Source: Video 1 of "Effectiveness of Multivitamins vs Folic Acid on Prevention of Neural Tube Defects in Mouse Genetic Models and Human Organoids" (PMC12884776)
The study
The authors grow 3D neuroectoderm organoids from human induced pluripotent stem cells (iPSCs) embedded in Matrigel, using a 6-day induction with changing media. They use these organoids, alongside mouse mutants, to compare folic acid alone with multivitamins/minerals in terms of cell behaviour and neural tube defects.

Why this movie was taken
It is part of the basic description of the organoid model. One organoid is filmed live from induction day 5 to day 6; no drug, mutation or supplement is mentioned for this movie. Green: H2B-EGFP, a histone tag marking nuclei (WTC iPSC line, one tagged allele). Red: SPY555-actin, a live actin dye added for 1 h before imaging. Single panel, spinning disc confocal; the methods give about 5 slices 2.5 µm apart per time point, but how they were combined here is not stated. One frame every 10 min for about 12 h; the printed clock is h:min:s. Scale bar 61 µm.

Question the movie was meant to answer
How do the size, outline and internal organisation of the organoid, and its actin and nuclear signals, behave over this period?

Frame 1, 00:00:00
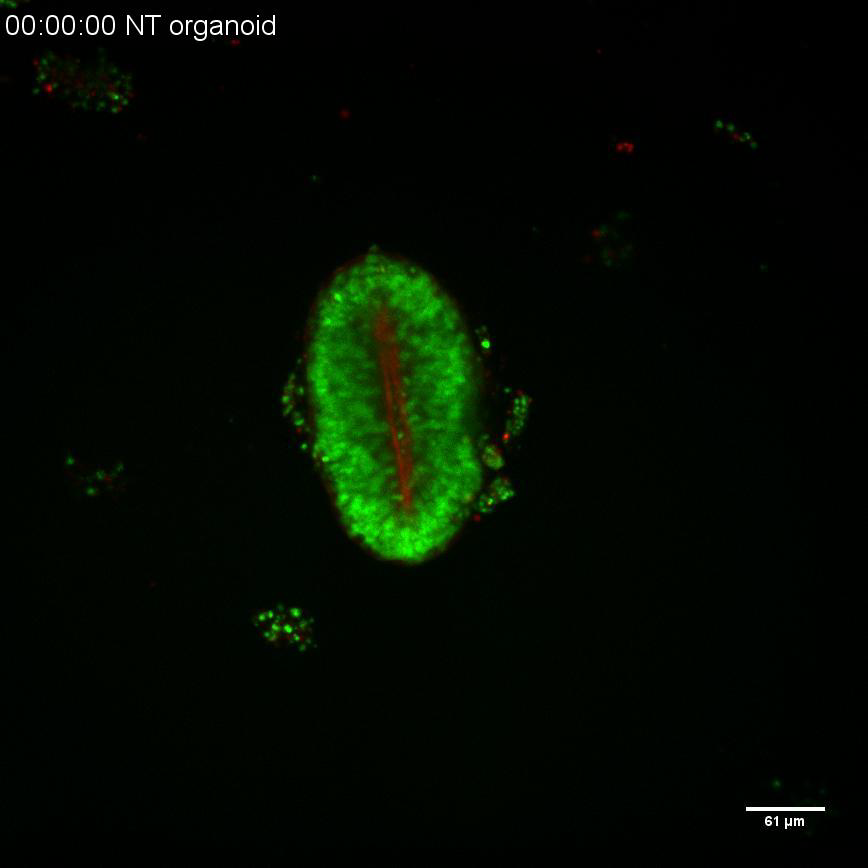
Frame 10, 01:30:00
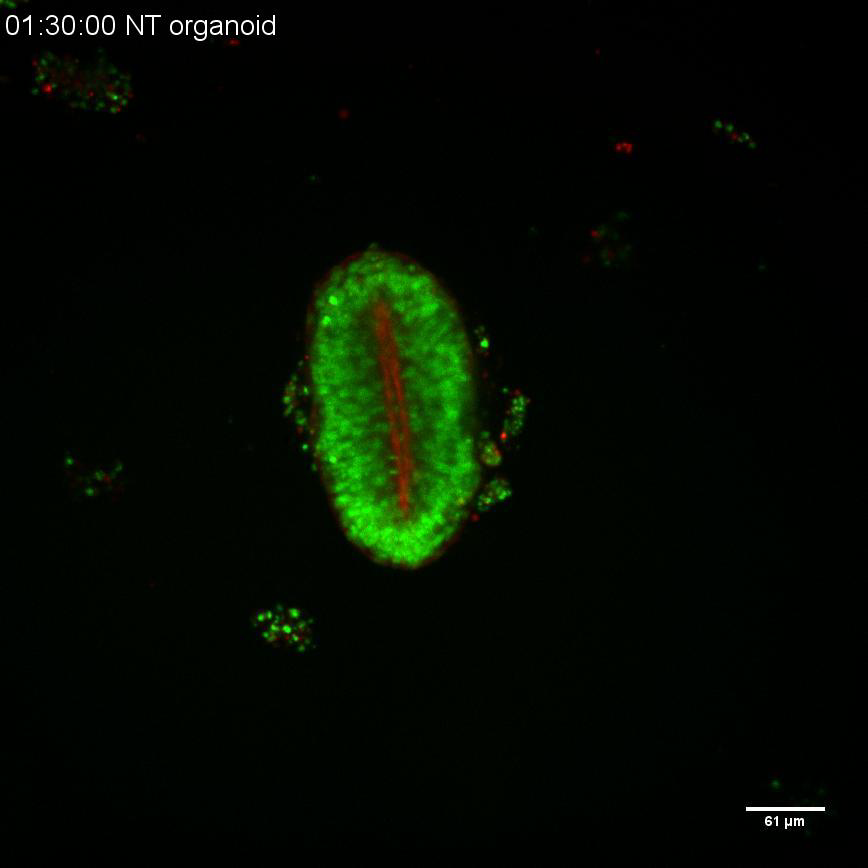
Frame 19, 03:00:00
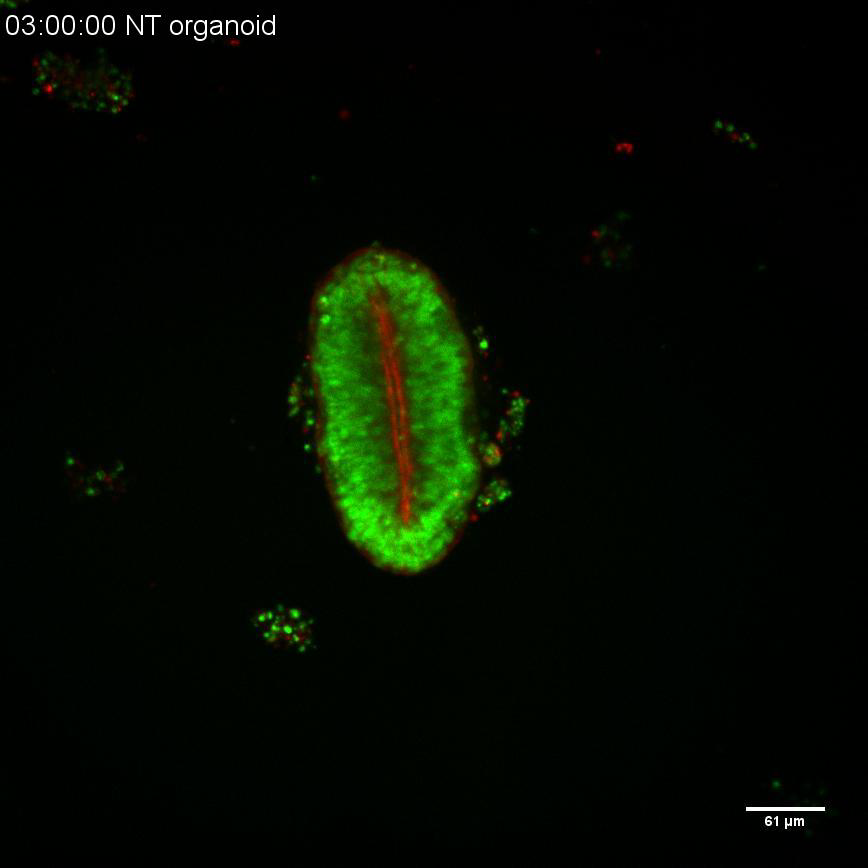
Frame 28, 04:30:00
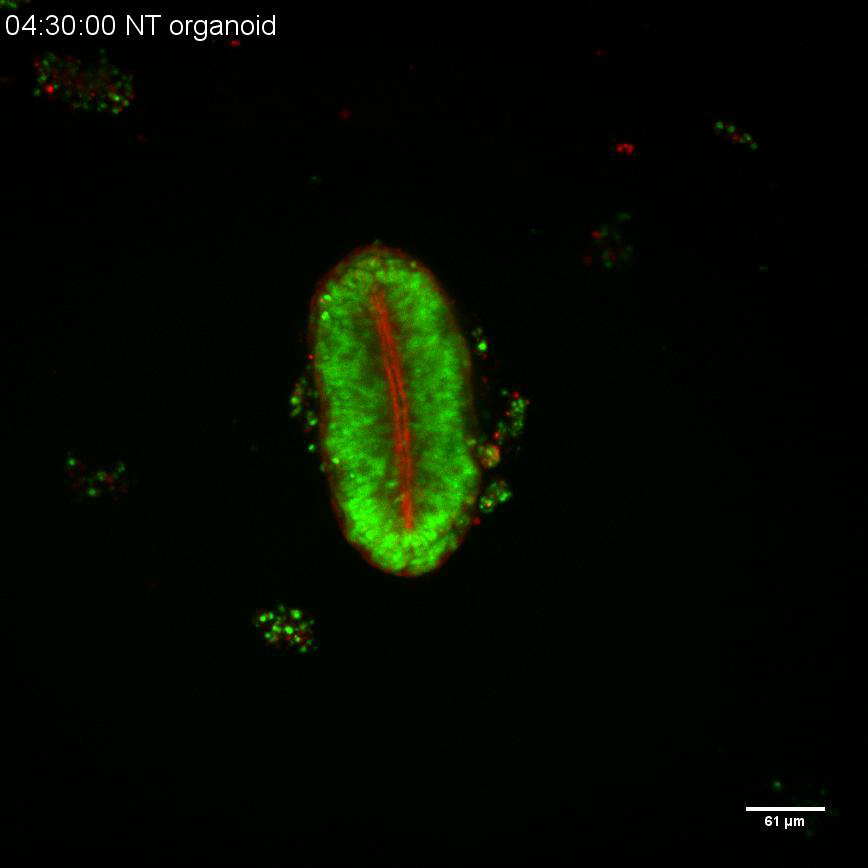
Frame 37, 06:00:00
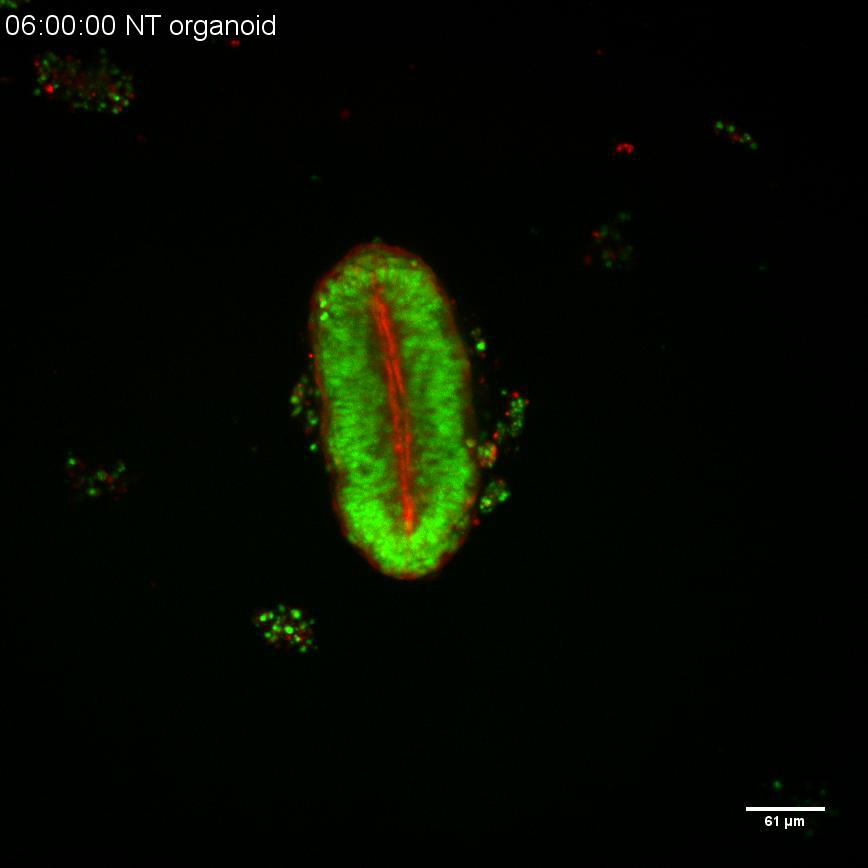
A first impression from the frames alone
The tube narrows as it lengthens at nearly constant sectioned area, resembling convergent extension without an embryo. Seen: earlier measurements put length rising from about 240 µm and mid-width falling from about 129 to 112 µm by 06:00, with little change in sectioned area and no lumen opening. Simple growth would enlarge the section, and a collapsing lumen cannot explain it because the slit stays about the same width. Known: neural plate narrows and lengthens by planar-polarised intercalation. Inference: an isolated human neuroectoderm tube, with no notochord or neighbouring tissue, may extend by itself, or matrix anisotropy may guide it. Rotation or a changing section through an ellipsoid remains a serious alternative.

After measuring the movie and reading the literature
Neural organoid lengthens as its side walls thin
Over 12 hours one human neural organoid became 11–17% longer and 14–20% narrower in the imaged slice, and the narrowing is mostly a thinner-looking wall on each side, so it does not show the sideways cell convergence that lengthens an embryo's neural plate.

The depth axis, cell borders and neighbour exchange were not imaged, so the proposed mechanism cannot be tested in this movie, and the joint lengthening and narrowing was found in 1 of 4 movies opened.

Within that one organoid the shape change is real. Its section lengthens from about 241 to 277 µm and narrows from about 132 to 111 µm at nearly constant area. The outer actin rim gives +11% and -20%. Tracked texture stretches about 14% along the axis, in the whole section and in each wall. Most narrowing is over by 06:00, while lengthening goes on. Remote debris stays put and in focus, clumps at the flanks follow the surface inward, and the green signal does not fade.

The convergent-extension reading does not follow. Convergence narrows a sheet within its own plane. This section cuts two walls either side of a slit, so its width is mainly two cell-layer heights. The distance from slit to outer edge falls at 18 of 18 wall positions, though three on the right end only slightly thinner. The direction that would have to converge lies in depth.

My own reading, shortening of the wall, is also only partly supported. If the walls were squeezed evenly, nuclei within each wall should draw together across it. They do not, although the same tracker recovers a synthetic squeeze of that size. Whole-section transverse strain is -9%, about half the outline change. Instead the nuclei shift towards the slit almost as a block and the dim zone beside the slit fills in. Shortened apical processes would produce this; so could a slow drift of the section away from the mid-plane, which I now rate at about 30%. Drift alone would not stretch both walls lengthwise. The end walls give mixed answers.

In three undyed movies, 0 of 3 narrowed and 1 of 3 lengthened over one to three hours. They are partial views of unstated age, but with the fivefold rise of the actin dye in the main movie they leave dye or imaging effects open.

The source paper shows fixed organoids going from round to elongated between days 1 and 6 (Fig. S5a) and plots end-point aspect ratios, so the elongation itself is not new. I found no time course and no mention of wall thinning. Apical shortening during outgrowth is known from the zebrafish optic vesicle. What remains new is a measured but single example. Full volumes with sparse membrane label, with and without dye, would decide it.

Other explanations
1) Roll, tilt or slow change of section: about 30%, raised after a check. For: about 10 µm deep stack (Methods); nuclei shift as a block and the apical dim zone fills, as an off-centre section would give. Against: remote gel in focus (0.97–0.99), flank debris follows the surface, and 14–15% longitudinal stretch in both walls, which drift alone does not produce.
2) Planar convergent extension in the hidden circumference: about 10%. Untested; nothing visible measures it.
3) Actin dye or imaging effect as the cause of a real change: about 15%. For: red rises fivefold; undyed movies do not narrow; jasplakinolide-type probes can affect actin (abstract). Against: zoom and possibly age differ; SiR-actin at 50 nM was reported safe in chick embryos (abstract).
4) Threshold, bleaching or display artefact: about 3%. Rim, three edge levels and longitudinal tracking agree. Part of the wall measure may reflect redistribution of nuclei, but the rim narrows too.
5) Slit closure alone: excluded as main cause, 5.5 of about 31 px.

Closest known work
Nearest for these organoids: PMC12884776 (source, opened): fixed organoids pass from round to elongated over days 1–6 (Fig. S5a). New here: within one organoid, lengthening goes with a thinner wall at nearly constant section area.
Nearest mechanism: PMC3898423 (opened, passages): zebrafish optic-vesicle cells shorten by contracting apical processes during evagination. Same: apicobasal shortening with outgrowth. Differs: cells were resolved there, in vivo; here it is inferred.
PMC9353482 (opened, passages): ROCK/myosin inhibition gives narrow elongated lumens in human neuroepithelial organoids; drug-induced end-point.
PMC8159931 (opened, passages): untreated human neural tube organoids mostly have round lumens, ROCK inhibition elongates them.
PMC12390842 (opened, passages): brain organoid light-sheet imaging; cells elongate with time, opposite sign.
PMC3554725, PMC6115189, PMC8303455, PMC12684325: not opened, abstracts only (neuroepithelial cysts; Xenopus intercalation; actin probes).

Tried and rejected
Uniform compression of the walls: my first reading, not supported by within-wall tracking with a working positive control. Combined red/green mask: contaminated by red brightening. First half-maximum length: caught debris until about f26. Early debris drift boxes and small-window tracks: jumped in sparse windows, replaced by template matches. Two sparse debris clumps (UR, LL) scored only 0.73–0.82 and were not used. Red lumen segmentation broke up from f46; the 25% slit level failed at the upper end from f31. Neighbour exchange and division counts not attempted: single nuclei are not resolved in this movie.

